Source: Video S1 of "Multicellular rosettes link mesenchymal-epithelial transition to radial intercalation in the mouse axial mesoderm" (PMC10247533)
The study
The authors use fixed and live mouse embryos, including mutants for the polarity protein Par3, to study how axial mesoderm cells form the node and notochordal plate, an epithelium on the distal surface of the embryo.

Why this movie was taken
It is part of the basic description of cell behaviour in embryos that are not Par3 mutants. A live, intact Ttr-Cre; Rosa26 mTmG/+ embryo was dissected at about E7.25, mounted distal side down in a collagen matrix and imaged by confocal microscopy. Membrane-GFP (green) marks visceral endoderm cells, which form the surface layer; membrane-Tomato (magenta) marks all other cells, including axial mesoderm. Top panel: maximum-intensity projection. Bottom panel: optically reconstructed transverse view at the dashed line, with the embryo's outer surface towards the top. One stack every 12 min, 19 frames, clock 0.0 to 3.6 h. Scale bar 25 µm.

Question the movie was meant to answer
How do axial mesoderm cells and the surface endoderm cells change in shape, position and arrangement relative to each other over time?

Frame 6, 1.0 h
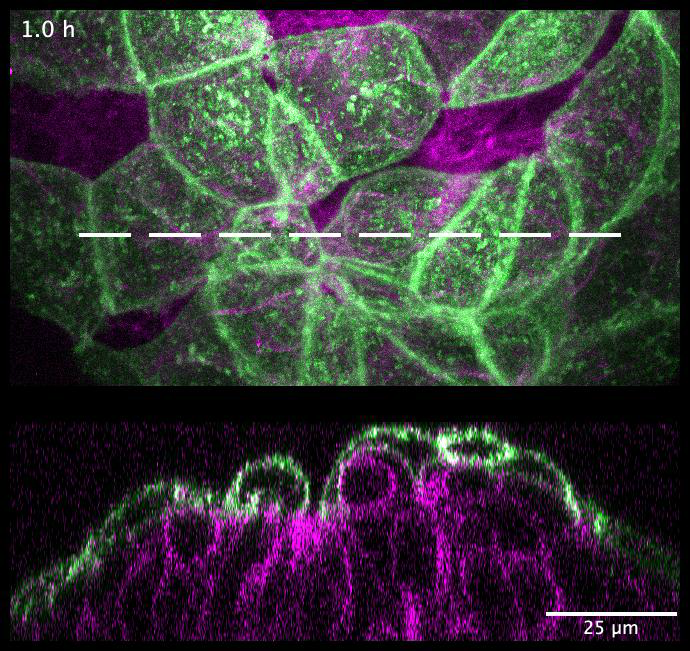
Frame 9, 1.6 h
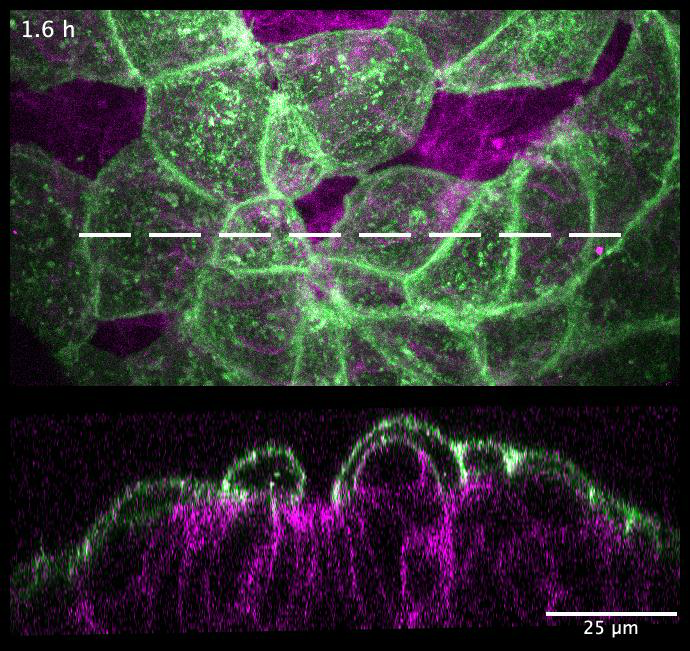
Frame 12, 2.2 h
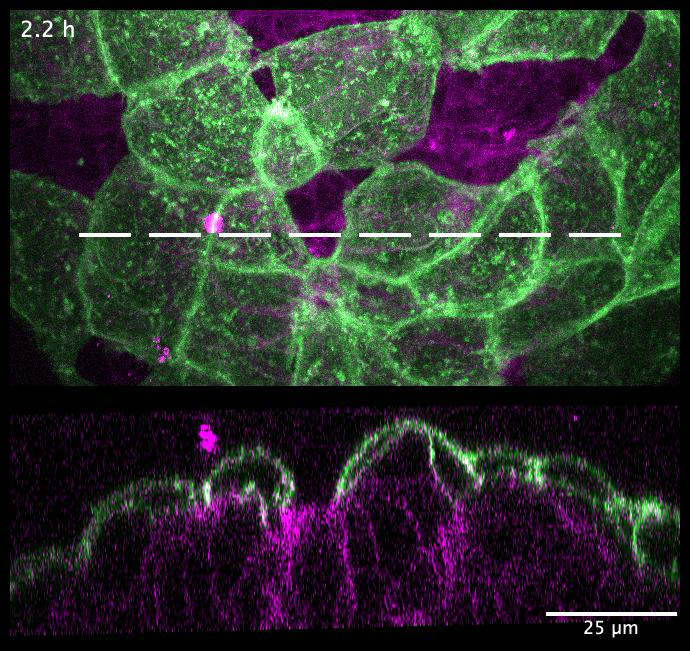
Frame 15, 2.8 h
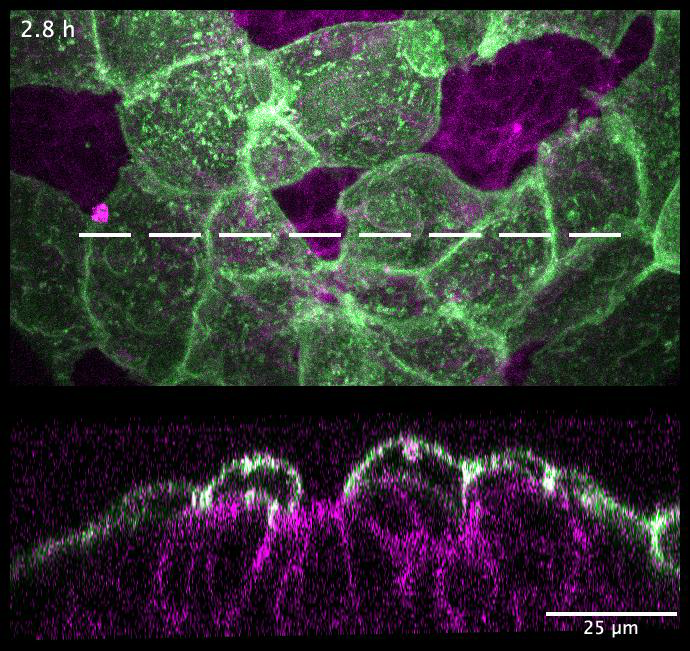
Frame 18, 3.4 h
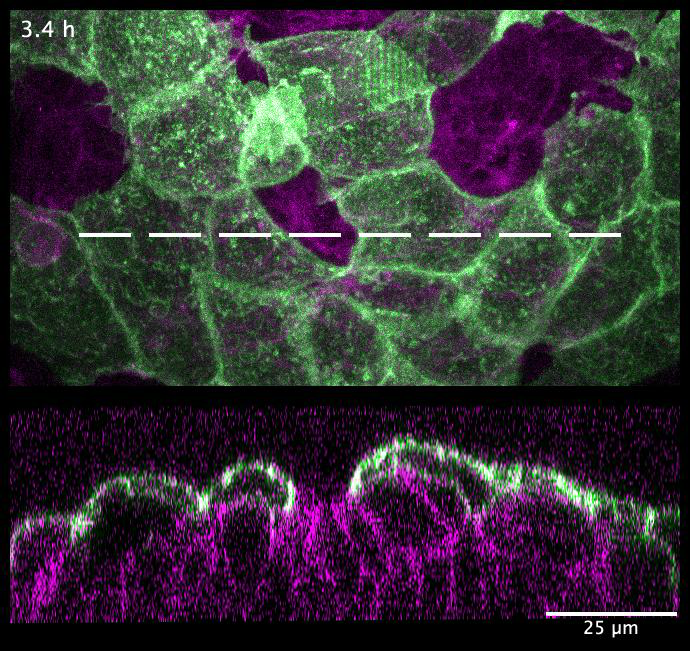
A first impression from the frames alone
Deep basal indentation of one endoderm cell narrows to a flask, then a ring, then a spot under its outer membrane, without breakthrough. Frames: the inner endoderm membrane rises until it nearly meets the outer one at 2.0-2.2 h. The GFP-lined hollow then narrows at 2.4 h, appears as a ring about 4 µm wide at 2.6 h and a bright spot at 2.8 h, and a membrane again spans the base. The ring and spot look positive for both GFP and Tomato. Inference: this could be an aborted path through the cell, or the endoderm pinching off and internalising a piece of mesoderm or a pocket of fluid. A transcellular attempt or trogocytosis-like uptake would be unexpected alongside emergence between cells.

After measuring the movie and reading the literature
Shrinking ring is probably a bulge leaving view
In one surface cell of one mouse embryo, a hollow that seems to pinch off is more likely the rim of a roughly 10 µm bulge from below sliding out of the fixed viewing slice, because a larger outline is still visible from above.

The test that would settle this, reading neighbouring optical sections, cannot be run, and the evidence is one cell in one movie.

Axial mesoderm cells push up from below and surface where endoderm cells part. One endoderm cell beside the opening is bent into a thin-roofed arch. In the transverse panel its underside rises to touch the outer membrane (frames 10-12), becomes a flask (13), a closed ring about 4 µm wide (14), a smaller ring (15) and a spot (16), with a floor beneath. The first reader saw this correctly.

The transverse panel is one fixed line through a moving tissue, so the top view was checked for what lies beside it. A thin contour is visible inside the same cell at frames 12-16. Hand traces beat 96.6-100% of shifted copies in both labels in 5 of 5 frames, but the hand was not blind. A blind trace made in green and scored in red passed in 2 of 5 frames, 12 and 15, and two automatic tests were uninformative. Both tracings show the lower edge moving 2-4 µm towards the section line, and both give a width of 9-11 µm at frames 15-16, when the section shows a ring of 4 µm or less and then a spot. Only the hand trace takes the edge past the line; the blind one stops just short, and some walls at frames 12-13 disagree by 1-3 µm.

The simplest account, about 70% likely, is that a rounded bulge slides off the section line. Because its head overhangs its neck (frame 13), a cut through its rim can look like a closed ring. Flattening in place may contribute, since the cell border moves only 8-10 px and no clear contour remains at frame 19. That the bulge is a mesoderm cell is inferred from a Tomato-outlined profile at frames 4-9. What drives it is untested.

Double label does not prove uptake, because the outer endoderm membrane is also Tomato-positive. No hole is seen through this cell.

The source paper reports endoderm deformation over 16 of 17 rosettes and pictures this embryo up to the flask stage in Figure 3M; neither it nor Figure S2 shows a ring. Uptake of neighbours by endoderm or surface epithelium is known in worms and fish, but is not shown here. What remains is a small possibility that a mesoderm cell top was briefly almost enclosed.

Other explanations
1. Pinching off and uptake of a piece of mesoderm (trogocytosis-like), about 7%. For: closed ring in one plane, both labels, slight Tomato excess, floor below. Against: the larger contour in the top view; no separate bright 2-4 µm body seen onward. Not excluded without neighbouring sections.
2. True flattening or withdrawal of the indentation in place, about 13% as the main cause. For: no clear contour by frame 19; the blind trace does not clear the line; the cell changes shape. Against: the contour is still 9-10 µm wide at frame 16. It may act together with the preferred reading.
3. Aborted path through the cell, about 4%. For: inner and outer membranes meet at frames 10-12. Against: no GFP-free hole is seen in this cell in the top view at frames 8-19; the nearby opening lies between cells. A hole smaller than the resolution is not excluded.
4. Macropinosome or fluid pocket shrinking, about 4%. For: dark interior. Against: it begins as a broad basal indentation with a Tomato-outlined profile. No fluid dye was used.
5. Noise, display or encoding fault, about 2%: the section structure is coherent in both channels over several frames.

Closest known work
PMC10247533 (source, opened): nearest. Same embryo and same endoderm deformation, pictured to the flask stage; the later ring is not shown or discussed. What is left as new is only the ring appearance, which is best read as a section effect.
PMC9536838 (opened): C. elegans endoderm cannibalises lobes of primordial germ cells; like the reader's uptake idea, but scission is not shown here.
PMC6781437 (opened): Eph/ephrin trogocytosis with Gulp1 in cultured cells and Xenopus gastrulation; small membrane transfers, not tested here.
PMC13522565 (opened): zebrafish surface epithelium takes up apoptotic cells with basal phagocytic cups; similar geometry, but targets are dying cells and no death marker exists here.
PMC12274442 (not opened, search result): apical emergence in Xenopus skin; related process only.

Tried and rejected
Ellipse fitting in the top view: 0.26-0.39 in the cell against 0.22-0.41 in control areas, not informative. Three-band peak coherence: only frame 13 (0.293) reached about the 95th percentile of 182 control patches; the other contour frames did not. Blind green path scored in red: passed in 2 of 5 frames, failed in 3. Tomato excess as proof of mesoderm content: rejected, the outer endoderm membrane is Tomato-positive too. Video S2: wrong label. Searches for visceral endoderm nibbling or engulfing, cell-in-cell, and emergence gave no direct match beyond the source.

